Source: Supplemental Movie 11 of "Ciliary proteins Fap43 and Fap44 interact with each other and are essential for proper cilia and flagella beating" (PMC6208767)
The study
The authors examine the conserved ciliary proteins Fap43p and Fap44p in the ciliate Tetrahymena thermophila, using tagging, biochemistry and gene disruption, and compare these mutants with cells lacking a heavy chain (Dyh6p or Dyh7p) of the two-headed inner dynein arm I1.

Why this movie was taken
To record the motion of individual cilia in a live mutant, for comparison with wild type. The cell is partly immobilised in 10% Ficoll on a poly-lysine-coated slide and filmed in transmitted light (grayscale, no fluorescent marker) with a high-speed camera and 63x oil lens. Single panel showing part of a cell and its ciliated edge. The methods state 200 frames per second (5 ms per frame); 100 frames would be about 0.5 s. No clock or scale bar is visible.

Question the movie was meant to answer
How do the cilia move in this mutant, and do they all move alike?

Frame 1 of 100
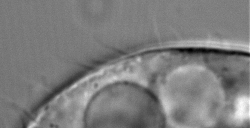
This is the edge of a living Tetrahymena cell, whose cortex carries rows of cilia, each rooted in a basal body just beneath the membrane. Inside each cilium, dyneins step along nine doublet microtubules, and the resulting sliding is converted into bending. Normally a cilium makes a fairly straight, fast power stroke, then a curved recovery stroke close to the cell surface, slightly out of phase with its neighbours, so waves travel along the rows. From other work, outer dynein arms mainly supply power and beat frequency, while inner arms, including two-headed I1, shape and regulate the bend. This mutant probably lacks the I1 heavy chain Dyh6p, although the genotype is uncertain; the test is whether its cilia still bend fully and in coordination.

At this instant the cell still bears cilia of substantial length, so the mutation has not abolished their assembly. One stands almost straight and upright near the crest of the cell, while several on the left flank lean obliquely over the surface. The neighbours could be at different beat phases or simply resting at different angles; a single frame cannot distinguish these. Few cilia are resolved, since most lie out of focus. Large rounded vacuoles, possibly food vacuoles, fill the cytoplasm beneath the smoothly curved cortex.

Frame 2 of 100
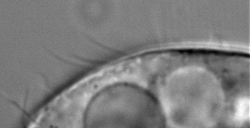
The cilia are actively beating: within one nominal 5 ms step, those on the left flank change shape while the cortex and vacuoles beneath barely shift, so the cell is not simply carrying them along. This argues against the resting cilia I allowed for in frame 1. Three flank neighbours now arch low over the surface, their outer parts curving away from the cell. Dynein-driven sliding is probably being turned into bends along these axonemes, so bending survives in this mutant. Whether this is a power or recovery stroke cannot be told from one step.

The three have similar curves, hinting at related beat phases, but farther down the flank one cilium stands nearly upright across another that leans outward. They may differ in phase or belong to different rows. The upright cilium near the crest has faded, probably by swinging out of focus. Because beating is three-dimensional, some of the flank change may also be cilia entering the focal plane.

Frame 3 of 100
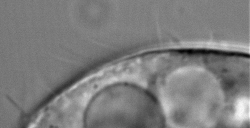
The three flank cilia keep moving together, now mainly in depth. Their arched shafts, sharp one step ago, have faded to faint traces, some of them brighter than background instead of darker, while the cortex beneath stays in place. That contrast reversal suggests they swept through the focal plane rather than stopped or flattened. In other work, Tetrahymena cilia swing sideways near the cell surface during recovery, which would produce such a change, but the stroke phase here is still a guess. Their joint departure strengthens the hint that these neighbours beat at related phases.

Not every cilium follows. Farther down the flank, the outward-leaning one stays in focus, nearly straight and little moved, while the upright one that crossed it is no longer resolved. It may be at a slower point of its cycle, or beating less than the others. Near the crest, an upright shaft is clearer and a short oblique segment has come into view beside it, so cilia there are probably moving into focus.

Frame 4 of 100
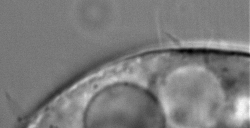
The flank cilia have carried on with their sweep: the faint traces of all three are now gone beside a cortex that has held still, so they have probably swung fully out of the focal plane. Their loss in sequence, from sharp to faint to absent over about 10 ms, fits continuous movement through depth better than a halt.

The outward-leaning cilium farther down the flank is also moving. Its shaft is a little steeper and blurred, with only the outer part still distinct, so it is probably tilting through focus, which weakens my suggestion that it beats less than the others. Its change is still smaller than theirs, consistent with a different phase.

Near the crest, the upright cilium is resolved over more of its length at almost the same angle, and the oblique one beside it has sharpened. Their opposite contrast suggests that they lie at different depths, perhaps in different rows, so their differing angles alone do not show faulty coordination.

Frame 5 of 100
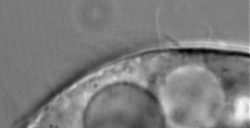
The cilia that can be followed in focus are now at the crest, while the flank cilia are probably continuing their sweep out of focus. The outward-leaning flank cilium has faded almost completely within one step while the cortex stayed put, so it too has probably swung out of focus, about two frames after its three neighbours. That delay supports a phase difference rather than a stalled cilium.

At the crest, the upright cilium is now resolved nearly to its tip and has a gentle bend, with its outer part turning more vertical. Dyneins are probably sliding its doublets unevenly along the shaft, although part of the curve may only now have come into focus. The oblique cilium beside it is fainter and lies a little lower. Farther along the crest, another cilium has appeared with a strongly hooked outer part, so this mutant can still form a sharp bend. Whether the hook belongs to a recovery stroke needs later frames.

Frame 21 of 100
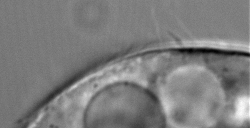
The three flank neighbours have now gone through a whole beat, so their dyneins run a regular cycle. About 20 ms after frame 5, their outer parts hooked sharply outward and toward the crest; they rose and left focus, and by frames 14 to 15 the same roots again carried the extended, arched shafts of frame 2, after 60 to 65 ms. They then paled and sank toward the surface, and short bent shafts are forming on the shoulder again. A free particle beyond them moved flankward as the cilia swung from hook to extended posture, and crestward as they returned low. The swing toward the flank is therefore probably the power stroke and the low return the recovery stroke. Low on the flank, kinked and then extended shafts have also come and gone.

The crest cilia behave differently. The hooked one unfolded to nearly upright by about frame 13 and then leaned obliquely toward the flank, so its hook probably ended a recovery stroke; it has since held that lean for about 20 ms. The upright one bowed strongly, straightened and has also changed little since. Poorly regulated dynein could cause such holding, but contact with the slide or mainly depthwise motion could also.

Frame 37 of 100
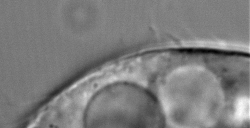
The flank and shoulder cilia keep a steady beat of about 65 ms, near 15 Hz, while two long crest cilia hold nearly the same posture throughout these 80 ms. The shoulder hook formed in frame 22 and again in frames 35 to 36, with the extended flank shafts in between. The bent shaft now beside the upright crest cilium is probably the outer part of the shoulder cilium rising after its hook, because it appeared at the same place in frame 24. This movement toward the crest is thus one cilium's own sweep and not evidence for a wave passing between cilia.

Farther down the flank, cilia beat more slowly: a pale upright shaft of frame 10 recurred in frame 26, after about 80 ms, and sharply bent shafts near it, last seen around frames 15 to 19, returned in frames 31 to 36. The two groups therefore do not keep a fixed phase, as a stable metachronal wave would require. Beside the quiet crest pair, the short oblique cilium left focus and returned, so viscous Ficoll alone cannot explain the pair's stillness. Adhesion to the slide remains possible, as does defective dynein regulation.

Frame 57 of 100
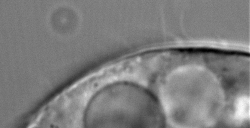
The flank cilia are still beating about every 65 ms, and one quiet crest cilium has broken its hold and beaten again. Extended flank shafts appeared in frames 41 and 54, with the shoulder hooks in frames 48 to 49 between them. In the last 20 ms the neighbours again went from short shafts near the surface to long, extended ones, then turned pale and vanished almost together while the cortex and vacuoles stayed put. Their timing agrees to about one 5 ms step, so these close neighbours share phase.

At the crest, the longer cilium had held its oblique lean for about 130 ms. It then reappeared around frame 45 as a short shaft farther along the crest, hooked in frames 47 to 49 and unfolded to nearly upright with a bend near its base. This closely repeats its hook of frames 5 to 9, about 215 ms earlier, in which time the flank cilia made about three beats. Its upright neighbour bowed strongly in the same period, as it did before, and has now straightened. Their dyneins can evidently still drive a large bend, but intermittently. Defective regulation is one explanation, with adhesion, depthwise motion or passive flexing in neighbours' flow as others.

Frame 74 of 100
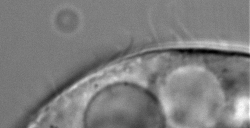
The mutant's flank and shoulder cilia have kept their 65 ms beat, and the crest cilia now show a wider range of motion than before. The longer crest cilium, nearly upright in frame 57, was oblique again by about frame 60 and has held that lean since, so it swung back and then paused as it did after its first unfolding. The upright cilium seemed to shift toward it, was lost around frame 64, and reappeared strongly bowed near its earlier site at about frame 72 before partly straightening. Its root and shape match the bowed posture seen before, so this is probably the same axoneme in another beat, about 100 ms after its last bow.

On the shoulder, a cilium lies low along the cortex with its outer part curving sharply outward. The same hook formed in frames 61 to 62, with the extended flank shafts in frames 67 to 68 between. A bend that recurs this regularly, just before the cilium rises, fits the end of a recovery stroke. Fast bending evidently persists, but neighbours differ in pace; uneven dynein regulation, adhesion or depthwise motion could explain that.

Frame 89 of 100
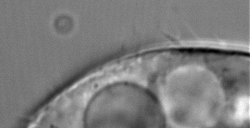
The mutant's cilia are still beating about 75 ms later, and one cilium has again repeated its bend on schedule. On the shoulder, a cilium first lay low along the cortex, then its outer part hooked sharply outward in frame 88, and now a short, nearly upright shaft stands there. The hook closely matches the one at this site in frame 74, 65 to 70 ms earlier, with extended flank shafts in frames 80 to 81 between. It is the seventh such hook at even spacing, so the same axoneme is very probably repeating one beat each time. The free particle drifted crestward while the cilium travelled low and is now at its turning point, which fits the end of a recovery stroke.

At the crest, the short cilium tilted steadily from nearly upright to oblique over about 20 ms, while the shoulder cilium changed shape markedly at each step. The bowed cilium straightened after frame 74 and has since faded. Their paler, longer neighbour kept much the same lean whenever resolved, having now held it for about 145 ms. Pace and extent thus still differ between neighbours, which suits uneven dynein regulation but does not exclude adhesion or depthwise motion.

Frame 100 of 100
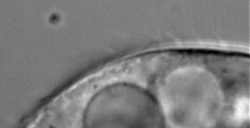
The cilia are still beating as the record ends. Extended flank shafts appeared again in frames 93 to 95. Beside the longer crest cilium, the pale shaft reappeared bowed in frame 97, straightened within about 5 ms and faded, probably the same axoneme repeating the stroke of frames 72 to 77, while its neighbour held nearly the same lean before losing focus too. Low on the flank, shafts also faded within 20 ms, leaving only material close to the cortex, which could be cilia folded low.

A free particle moved flankward and outward for about 30 ms as the flank cilia swung to their extended posture, then came partly back as they returned low. Across the record it oscillates at the flank cilia's rate and its flankward steps exceed its returns, so the beating probably still pumps fluid toward the flank.

Overall, this mutant's cilia bend strongly and repeatedly but not alike. One flank and shoulder group beats steadily near 15 Hz with nearly shared phase, cilia just below it are slower, near 12 Hz, and two crest cilia beat intermittently. That could reflect faulty dynein regulation, but without wild type, and with adhesion, viscosity and depthwise motion unresolved, it cannot be assigned to I1.

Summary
This Tetrahymena mutant beats its cilia throughout the record, nominally about 0.5 s. Dyneins slide the axonemal doublets, and the cilium converts that sliding into bends that sweep it through the fluid. Three neighbours on the flank and shoulder repeat the same cycle about every 13.2 frames (66 ms, near 15 Hz): extended and arched over the flank (frames 2, 15, 28, 41, 54, 68, 81, 94), pale and sinking toward the surface, sharply hooked toward the crest (9, 22, 35, 48, 62, 75, 88), then rising out of focus and extending again. Cilia just below them on the flank repeat about every 17 frames, near 12 Hz. At the crest, one long cilium hooked and unfolded in frames 5 to 16, held an oblique lean for about 130 ms, hooked and unfolded again in frames 45 to 60, then held the lean almost to the end. Its neighbour bowed and straightened around frames 7 to 15, 51 to 56, 72 to 77 and 97. Cortex and vacuoles stayed essentially in place. Their tiny four-frame jitter is at 50 Hz on the nominal clock and is probably equipment vibration, not beating.

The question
The cilia bend strongly and cyclically, so motility survives, but they do not all move alike. The flank and shoulder neighbours agree in phase to about one 5 ms step, while the cilia below run at a different rate, so these two groups slip past each other and no stable metachronal wave joins them. The long crest cilia are intermittent. The swing from hook to extended posture, about 30 ms, is probably the power stroke, because a free particle moves flankward during it; the low return, about 35 ms, is probably the recovery stroke. In other work, wild-type Tetrahymena cilia beat metachronally at about 42 Hz (PMC9776847), or 21 ± 9 Hz with a bead on the tip (PMC12517402). In Chlamydomonas, an I1 mutant has lower beat frequency, smaller amplitude and poorer coordination (PMC11656769). Slow, poorly coordinated beating here would fit that, but Ficoll, adhesion and the uncertain genotype prevent assigning it to I1.

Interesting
The free particle oscillates at 15 Hz in step with the flank cilia, and each flankward step is about 1.6 times the return, giving a net drift toward the flank. The mutant cilia therefore probably still pump fluid directionally. Confidence is high for the rhythm and moderate for pumping, with one particle; many beads near beating and paralysed cells would test it.

The change from about 15 to about 12 Hz happens between adjacent stretches of the flank. Neighbours could be uncoupled by weakened dynein regulation, or the lower cilia could be slowed by the slide. Confidence is high for the difference, low for its cause. The same measurement on free and attached cilia in wild type, mutant and rescued cells would separate these.

The long crest cilium beat twice, about 215 ms apart, pausing each time in the same oblique posture, roughly where a power stroke would end. That could mean a failure to start recovery, or adhesion. Confidence is moderate for the pattern, low for its cause; longer, three-dimensional records would test it.

